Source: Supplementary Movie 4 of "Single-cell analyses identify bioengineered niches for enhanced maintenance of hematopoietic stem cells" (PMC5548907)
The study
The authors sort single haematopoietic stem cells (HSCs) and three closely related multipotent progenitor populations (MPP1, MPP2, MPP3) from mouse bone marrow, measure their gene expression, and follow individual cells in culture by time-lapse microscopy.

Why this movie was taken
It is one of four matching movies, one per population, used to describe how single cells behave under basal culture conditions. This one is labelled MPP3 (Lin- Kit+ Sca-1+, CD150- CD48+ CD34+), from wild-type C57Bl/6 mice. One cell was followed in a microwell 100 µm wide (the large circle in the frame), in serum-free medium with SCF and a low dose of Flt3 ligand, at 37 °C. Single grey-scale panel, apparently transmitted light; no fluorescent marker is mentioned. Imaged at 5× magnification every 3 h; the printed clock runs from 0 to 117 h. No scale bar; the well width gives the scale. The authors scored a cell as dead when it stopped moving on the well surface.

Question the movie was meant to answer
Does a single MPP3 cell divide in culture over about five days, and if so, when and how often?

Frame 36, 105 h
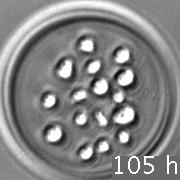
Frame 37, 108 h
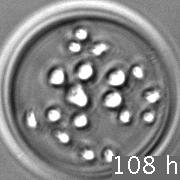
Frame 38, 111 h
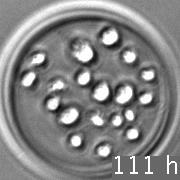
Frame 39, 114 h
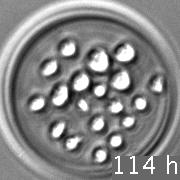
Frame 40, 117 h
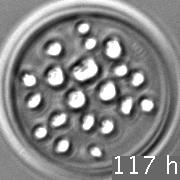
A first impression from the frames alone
Large non-dividing cells stay together in the inner part of the well while small cells fill the outer zone. Frames: from 108 to 117 h the five largest cells form a loose group in the middle to upper middle of the well, while most small cells lie farther out. By eye their mean distance from the well centre is clearly shorter than that of the small cells in all four frames, most strongly at 108 and 117 h (roughly 18 versus 32 µm at 117 h). A few small cells also lie in the middle. The group stays close although positions change between frames. The notes record the size difference but not this arrangement. Inference: the large cells could be close kin, could migrate less, could settle toward a slightly dished floor because they are heavier, or could hold the centre while small motile cells disperse. Large bodies cannot get quite as close to the wall, which explains only a few µm. At 105 h the pattern is weak, so it may be new or chance.

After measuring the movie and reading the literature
Large blood progenitors lie inward at some times
In one small well of dividing mouse blood progenitor cells, the five largest cells lay clearly nearer the middle than their smaller relatives in two of the last four snapshots, but this came and went, was measured in only one well, and its cause is untested.

The claim needs other MPP3 wells, a floor map and lineage tracking. None can be had from this movie, and a test of whether the large cells keep their place came out negative in 4 of 4 steps. The claim is therefore narrowed to one well.

A single MPP3 cell gave about twenty descendants. From 108 h five cells stand apart in size. That they do not divide is inferred, because cells cannot be linked across 3 h. My counts match those printed in Fig. 2a.

The large cells do lie inward, but unevenly in time. They average 16.9 µm from the centre against 33.0 µm for small ones at 108 h (p=0.001), and 18.7 against 32.2 µm at 117 h (p=0.005). At 111 and 114 h the difference is within chance (p=0.11, 0.16), and at 105 h it is nil. Over the four frames, 17 of 20 large-cell positions fall in the inner half of the accessible area, but only 28 of 56 small-cell positions fall in the outer half. Small cells are thus evenly spread and do not fill the rim.

Simulated cells wandering at different speeds reach the four-frame difference in 0.03 to 2.4% of runs, before allowing for frames picked after looking. Body size against the wall explains about 1 µm, and rim shading is unlikely because outer cells at the eight-cell stage look no smaller.

The colony as a whole lay inward from 66 to 87 h. So the large cells may simply keep an earlier position while small ones spread. Against this, the small cells' spread rises and falls, back to an inward place at 105 h, and the largest object moves some 30 µm between frames. Chance is as likely as a real bias.

The other wells do not settle it. HSC and MPP1 hold too few cells, and MPP2 is mixed: an inner cell looks largest at 111 h, while at 114 h the only undivided cell is by the wall. Debris off centre in MPP2 and HSCs by the wall argue against a bowl-shaped floor there, not in this well.

Fig. 2a shows the arrangement but the paper does not describe it; Figs 2, 3 and 5, Supplementary Fig. 2 and the supplement text hold no size or position analysis. The nearest paper I opened reports state-dependent motility in human progenitor clones. What is left as new is slight: one well, an intermittent effect, cause untested.

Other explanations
1) Chance arrangement of a few roaming cells, noticed after the fact. For: one well, 2 of 4 frames individually significant, none at 105 h, no significant place memory. Against: walkers reach the four-frame difference in only 0.03-2.4% of runs, and the top-five sign is positive from 90 to 117 h. 40%.

2) Dished floor with heavier cells settling inward. For: the whole colony lies inward early. Against: debris in the MPP2 well stays at 30.2-30.7 µm over 102-120 h and HSCs lie by the wall, but these are other wells, and debris may be stuck. A floor map does not exist. 8%.

3) Geometry or optics: large bodies cannot touch the wall, or the rim makes cells look small. Against: about 1.2 µm from hard discs; outer cells at the eight-cell stage look no smaller. 4%.

4) Kinship or adhesion of large cells. For: close spacing at 108 and 117 h. Against: ordinary spacing at 111 h, no significant place memory, no lasting contact by eye. Lineage cannot be followed at 3 h. 8%.

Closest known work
Nearest: PMC9519589 (opened by keyword passages), time-lapse of human megakaryocyte-erythroid progenitor clones. Same: motility within clones depends on cell state; erythroid progenitors stay in tight colonies, megakaryocyte progenitors move most. Differs: human cells, open colonies, and no size-by-radius measurement in the passages read. Left as new: only a possible link between cell size and distance from the centre within one confined clone, in one well.

PMC6631836 (opened by keyword passages): human HSCs in microcavities, two populations at different places at day 14, not distinct at day 21. Differs: larger 3D cavities, stromal co-culture, height rather than radius, no size classes.

PMC4649139 (abstract only): HSCs become less motile than progenitors in vivo. Differs: marrow, no size.

Seven searches returned no paper on size-dependent radial position of blood progenitors in microwells.

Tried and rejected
- Correction: I first called the large MPP2 cell near the wall the largest at 108-117 h. Its segmented area is inflated by the dark wall; on enlargement an inner cell looks largest at 111 h, and only 114 h is a fair counter-example. MPP2 now counts as mixed.
- Wall exclusion by body size: edge-gap and area-fraction tests gave much the same p; hard discs about 1.2 µm.
- Wrong well centre: ±4 px does not reverse the sign.
- Class size: top 3 to 7 tested; 108 and 117 h hold for all, 114 h for none, 111 h only for the top 4; 105 h turns negative for the top 3, 6 and 7.
- Earlier frames: 96 h agrees and 99 h marginally; 102-105 h do not; over 69-87 h the top three lie outward on average.
- Place memory of the large group by rotated controls: not significant in 4 of 4 steps.
- Even spread of small cells: not rejected at 108-117 h, so no rim preference.
- HSC and MPP1 segmentation caught the rim and was discarded.
- Template tracking of MPP2 debris with whole-frame registration was too noisy.
- Nearest-match displacement is a lower bound and cannot rank motility of large against small cells.
- Cannot be run here: other MPP3 wells, bead floor map, minute-scale lineage.

